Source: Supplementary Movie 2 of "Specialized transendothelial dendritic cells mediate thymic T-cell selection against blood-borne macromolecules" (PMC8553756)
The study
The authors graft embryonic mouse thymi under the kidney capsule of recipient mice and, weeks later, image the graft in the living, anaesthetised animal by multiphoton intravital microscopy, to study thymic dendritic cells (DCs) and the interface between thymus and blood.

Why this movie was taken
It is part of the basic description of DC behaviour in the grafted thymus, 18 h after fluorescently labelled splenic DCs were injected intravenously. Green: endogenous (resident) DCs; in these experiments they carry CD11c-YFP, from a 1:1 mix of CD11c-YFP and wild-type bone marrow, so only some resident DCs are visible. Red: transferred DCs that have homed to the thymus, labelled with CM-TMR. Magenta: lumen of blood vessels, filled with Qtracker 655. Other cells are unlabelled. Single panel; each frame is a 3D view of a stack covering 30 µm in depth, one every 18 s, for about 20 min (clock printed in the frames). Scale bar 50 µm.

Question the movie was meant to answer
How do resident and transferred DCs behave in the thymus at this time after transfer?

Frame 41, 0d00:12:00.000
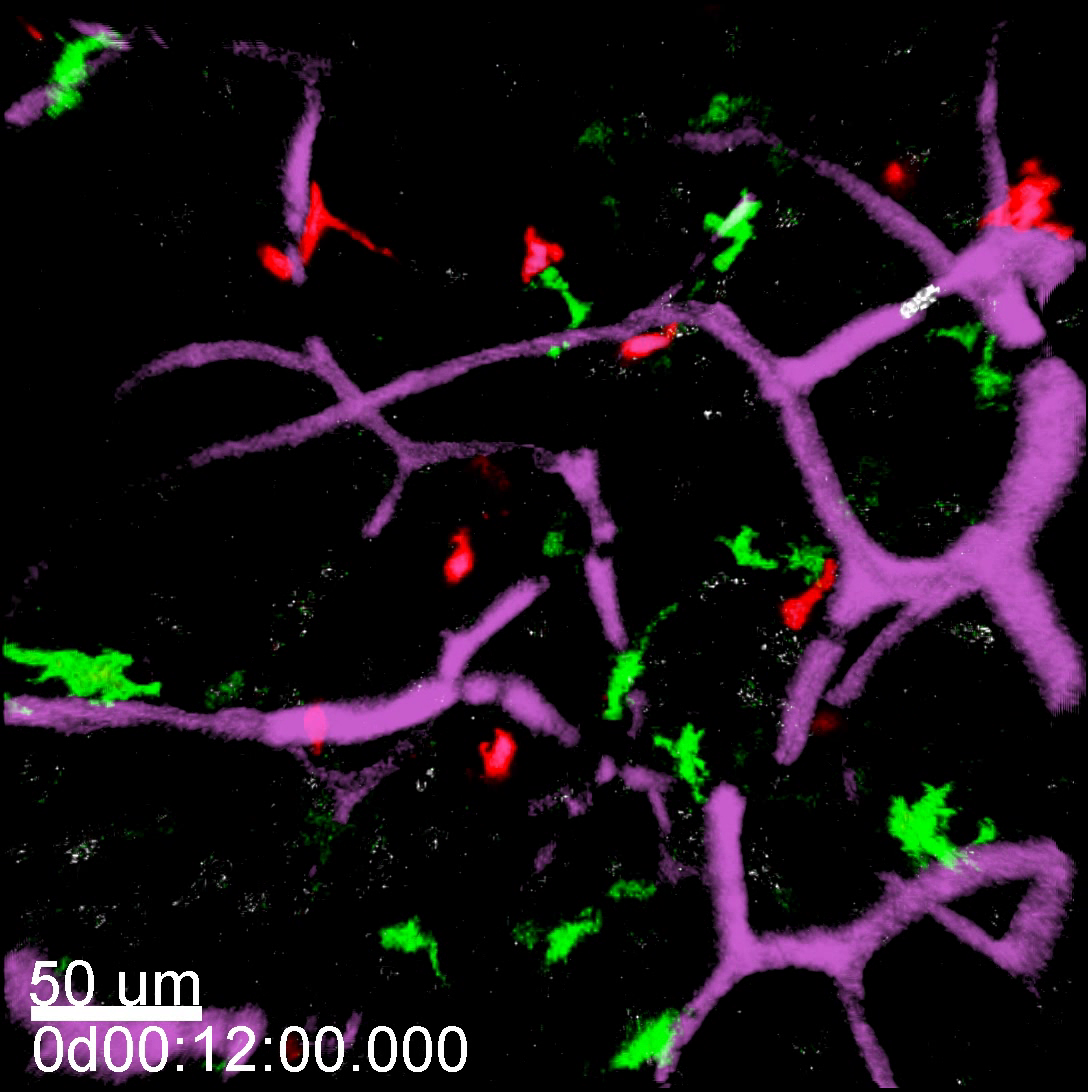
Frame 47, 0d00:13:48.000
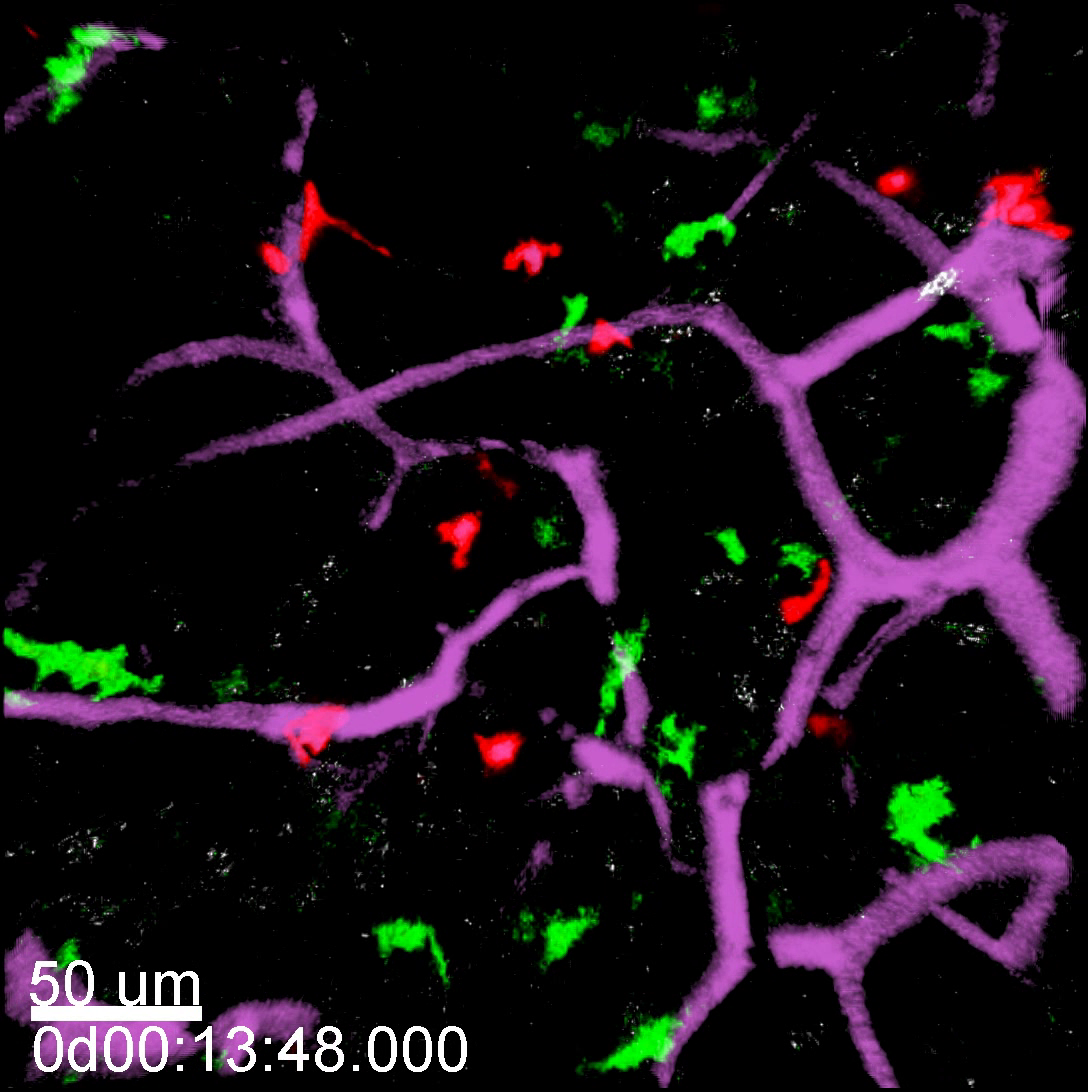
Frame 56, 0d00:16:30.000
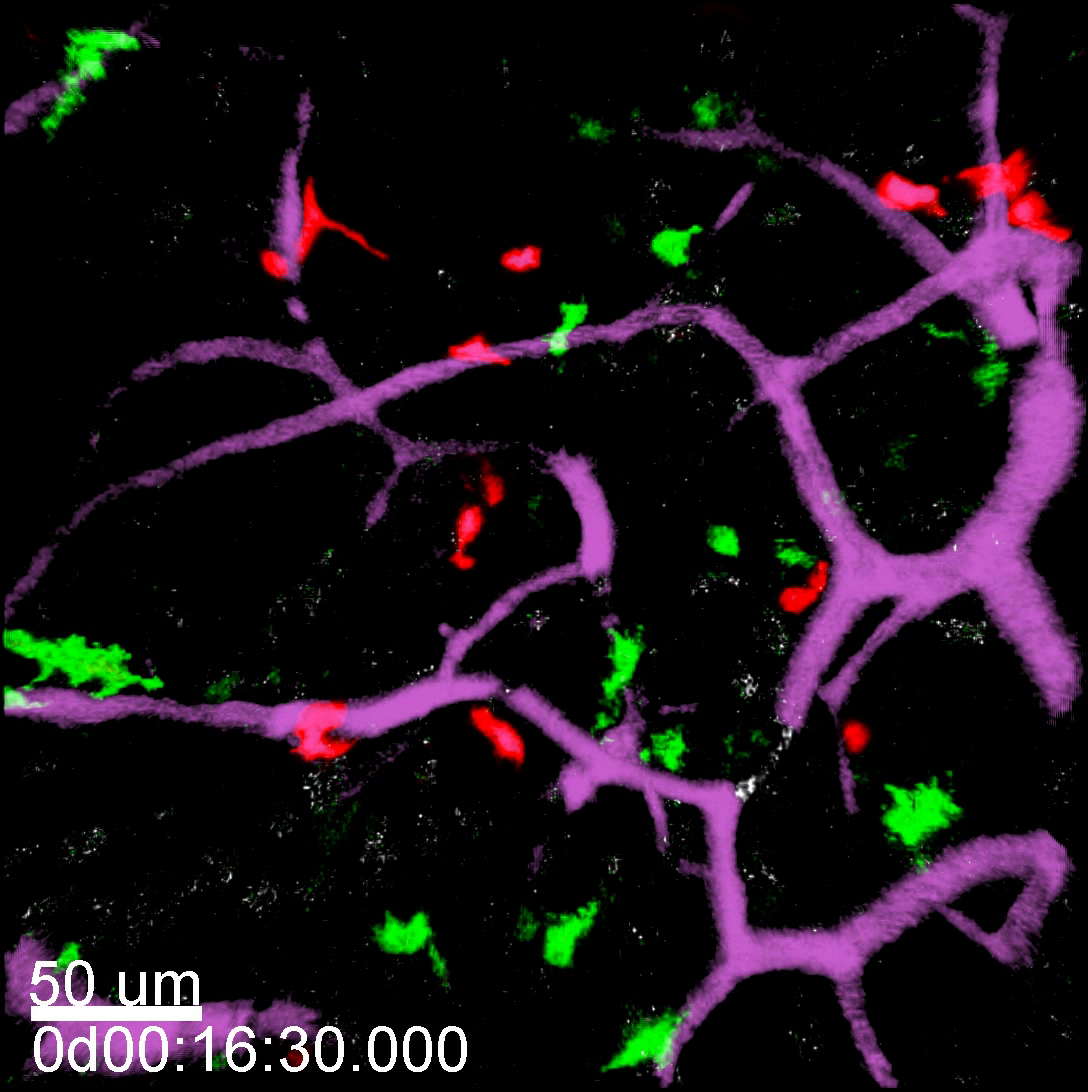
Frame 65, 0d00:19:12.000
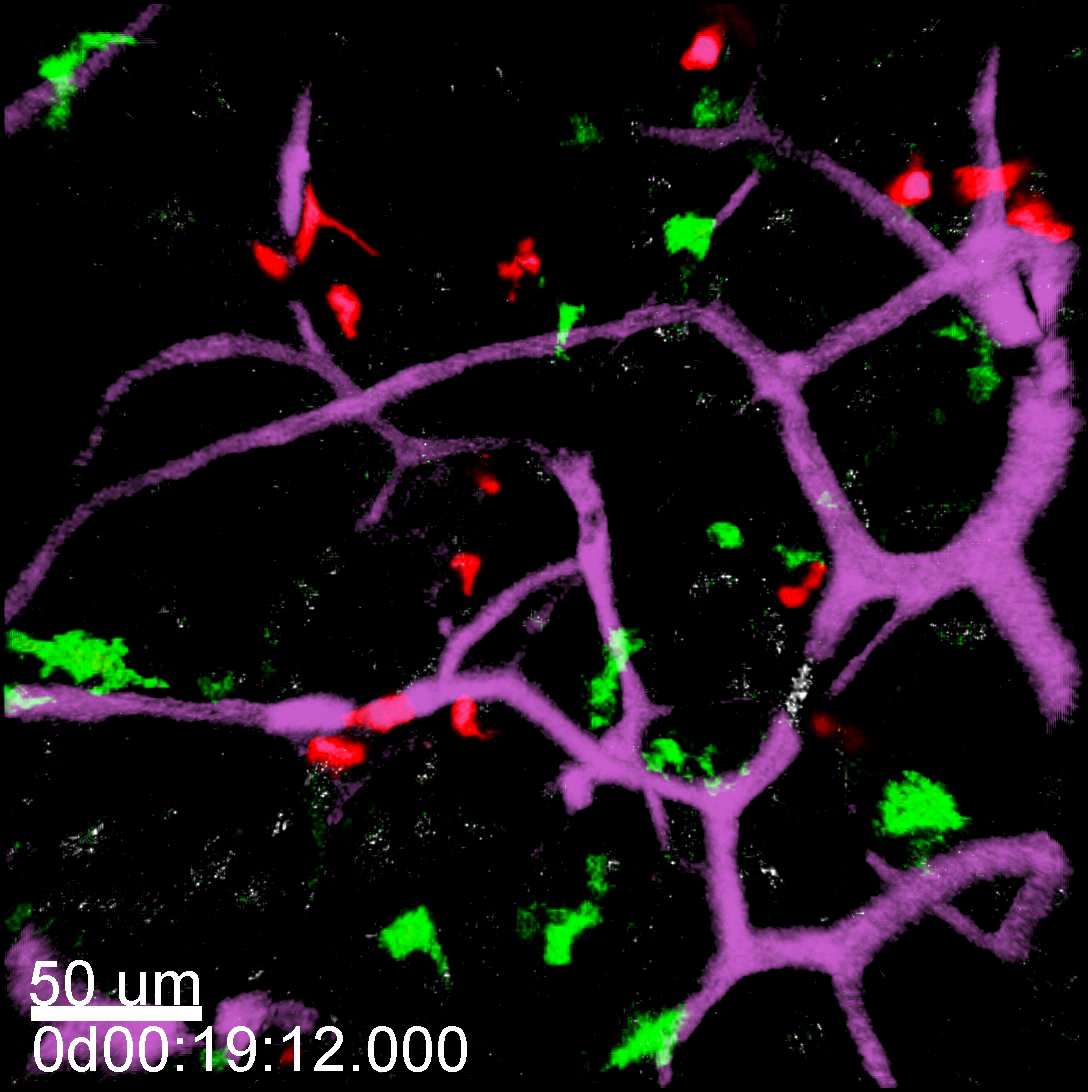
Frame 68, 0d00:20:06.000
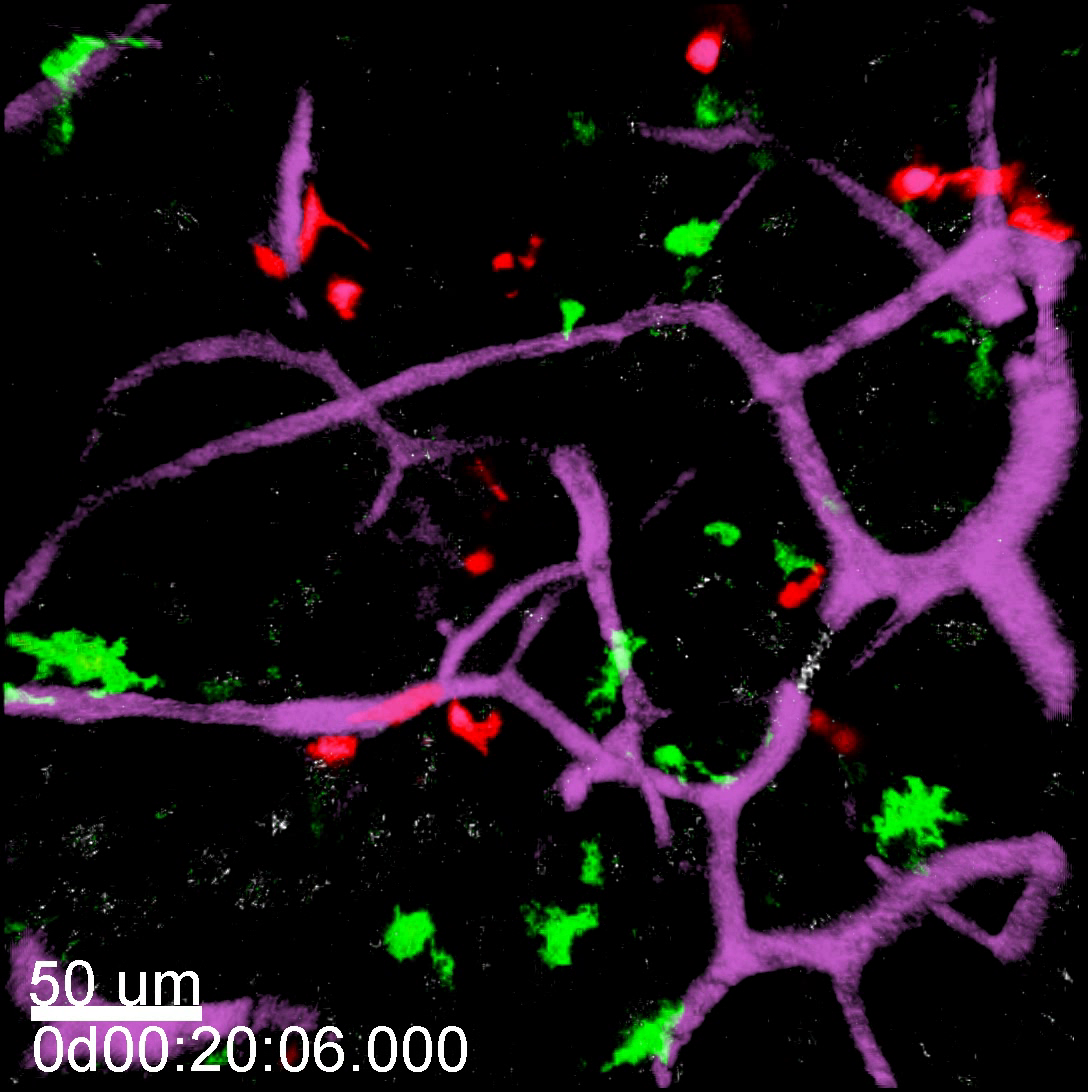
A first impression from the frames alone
A transferred DC takes the full width and outline of a vessel lumen and lengthens along it, beside a second body outside. Seen: a CM-TMR signal overlaps the lumen from frame 37, broadens with a lobe outside the outline by frames 43-58, then appears in frames 60-68 as two bodies. One matches the lumen's width and edges with a sharp end against dye-filled lumen and advances along the axis; the other lies below the vessel. Established: DCs can cross endothelium and crawl inside vessels. Inference: this could be a newcomer in the lumen 18 h after transfer, either still entering or leaving the graft. The lobed stage would suit a cell straddling the wall, and the two bodies could be two cells or one that separated. A flat cell on the wall can look identical in projection.

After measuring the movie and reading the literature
Dendritic cell apparently moving inside a thymus vessel
In one event, 18 hours after injection, a dendritic cell in a living mouse thymus graft takes the outline of a small blood vessel and lengthens along it, probably inside it, after parting from a second labelled body just outside the wall.

The tests that would settle this, orthogonal sections, an endothelial label or an intravascular antibody pulse, cannot be run on a projected movie. What follows rests on outlines, from one event in one movie.

The sequence itself is seen. A dim red signal sits above the vessel edge in frames 27-31 and inside the outline from frame 32. At frame 43 the red area jumps from 50 to 169 µm²; a faint neighbouring vessel loop dims at the same step, so a focal shift may contribute. A lobe then grows beyond the lower wall, from 11 to about 100 µm² by frame 61, with a waist at the wall in frames 54-57. The two part, each about one cell in area. Two overlapping cells fit better than one cell torn in two.

The upper body is 99-100% inside the vessel mask in 8 of 8 frames, whereas 0 of 16 object-frames of other vessel-overlapping red objects exceed 59%. Its front fills most of the outline and advances at a fitted 7.5 µm/min; its length rises from about 10 to 25 µm. In 3 of 8 frames the dye around it falls away. This favours a cell in the lumen, about 70%.

Several measurements go against that. Dye is present around the body in the other 5 frames. Gaps in dye occur in this segment in frames 12-26 with no red cell. The joined object was already 86-93% inside in frames 43-50, although part of it later lay outside, so containment is not specific. The rear shows no net advance over frames 61-68 and the front slips back once, so the late phase is elongation more than travel; centroid movement is about 4 µm/min. Both colours saturate. A flat cell outside the wall remains possible, about 30%. Whether the second body crossed the wall or slid from behind the vessel is about even, and untested.

No repeat was found. Movie 1 was too insensitive to count and Movie 3 has no transferred cells.

The paper already plots luminal homed DCs at 18 h (Fig. 5e), and proposes luminal crawling or reverse crossing without showing either. Its authors told a reviewer that intravital resolution cannot map blood-exposed parts of single cells. Crawling at similar speed is known for other leukocytes in kidney capillaries. What remains new is one probable, uncommented live example of a state the paper measured in bulk.

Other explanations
1. Flat perivascular cell on the upper or lower face of the vessel (about 30%). For: same look in projection; dye present around it in 5 of 8 frames; dim red first seen outside the upper edge. Against: no overhang in 8 of 8 frames; dye loss around it in 64-66, which an independent dye gap could also give.

2. One straddling cell that splits, or a division (about 10%). For: waist in frames 54-57, two similar halves. Against: the total reaches twice a typical cell area; no rounding seen before separation.

3. A cell entering the lumen from tissue (about 15%). For: dim red above the edge, then inside the outline. Against: the path is largely out of the imaged depth and may simply cross over or under.

4. Focal drift explaining the jump at frame 43 (about 50%, start only). For: a faint neighbouring vessel loop falls from 2105 to 1205 px at that step. Against: red turnover elsewhere is not raised (0.30).

5. Arrival by flow and arrest at frame 43: fits an 18 s jump, not separable from 4.

6. Second body merely emerging from behind the vessel (about 55%, the complement of wall crossing): no measurement here excludes it.

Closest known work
PMC8553756 (source, opened): nearest. Same preparation; luminal homed DCs counted at 18 h by flow cytometry, luminal crawling proposed. Left as new: one uncommented live example, probable rather than proven.
PMC5821889 (opened, passages): leukocytes crawl inside uninflamed glomerular capillaries; CD4 T cells at about 9 µm/min, near the 7.5 µm/min front speed here; MHCII+ monocytes patrol. Differs: cell types and organ.
PMC11293686 (opened, keyword passages): intravital native mouse thymus; no DC crawling in the passages returned.
PMC8485030 (abstract only): patrolling monocytes crawling inside vessels.
PMC6901223 (abstract only): DCs re-crossing endothelium, in vitro assay.
PMC6440485 (abstract only): DCs inside lymphatic capillaries.

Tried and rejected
Core dye exclusion by colour: unusable, because both channels saturate and red cells bleed into blue.
Dye gap as proof of plugging: weakened, since gaps occur in frames 12-26 without a red cell.
Vessel swelling beside the body: widths too noisy, no consistent change.
Identity with the cell that disappears beside the large left resident at frames 22-26: not supported; a separate dim signal is already near x = 305 at frames 23-24.
Lateral drift: too small to explain the movement.
Movie 1 as a control: too insensitive.
Flow direction was not measured, so the reader's "downstream" is untested.

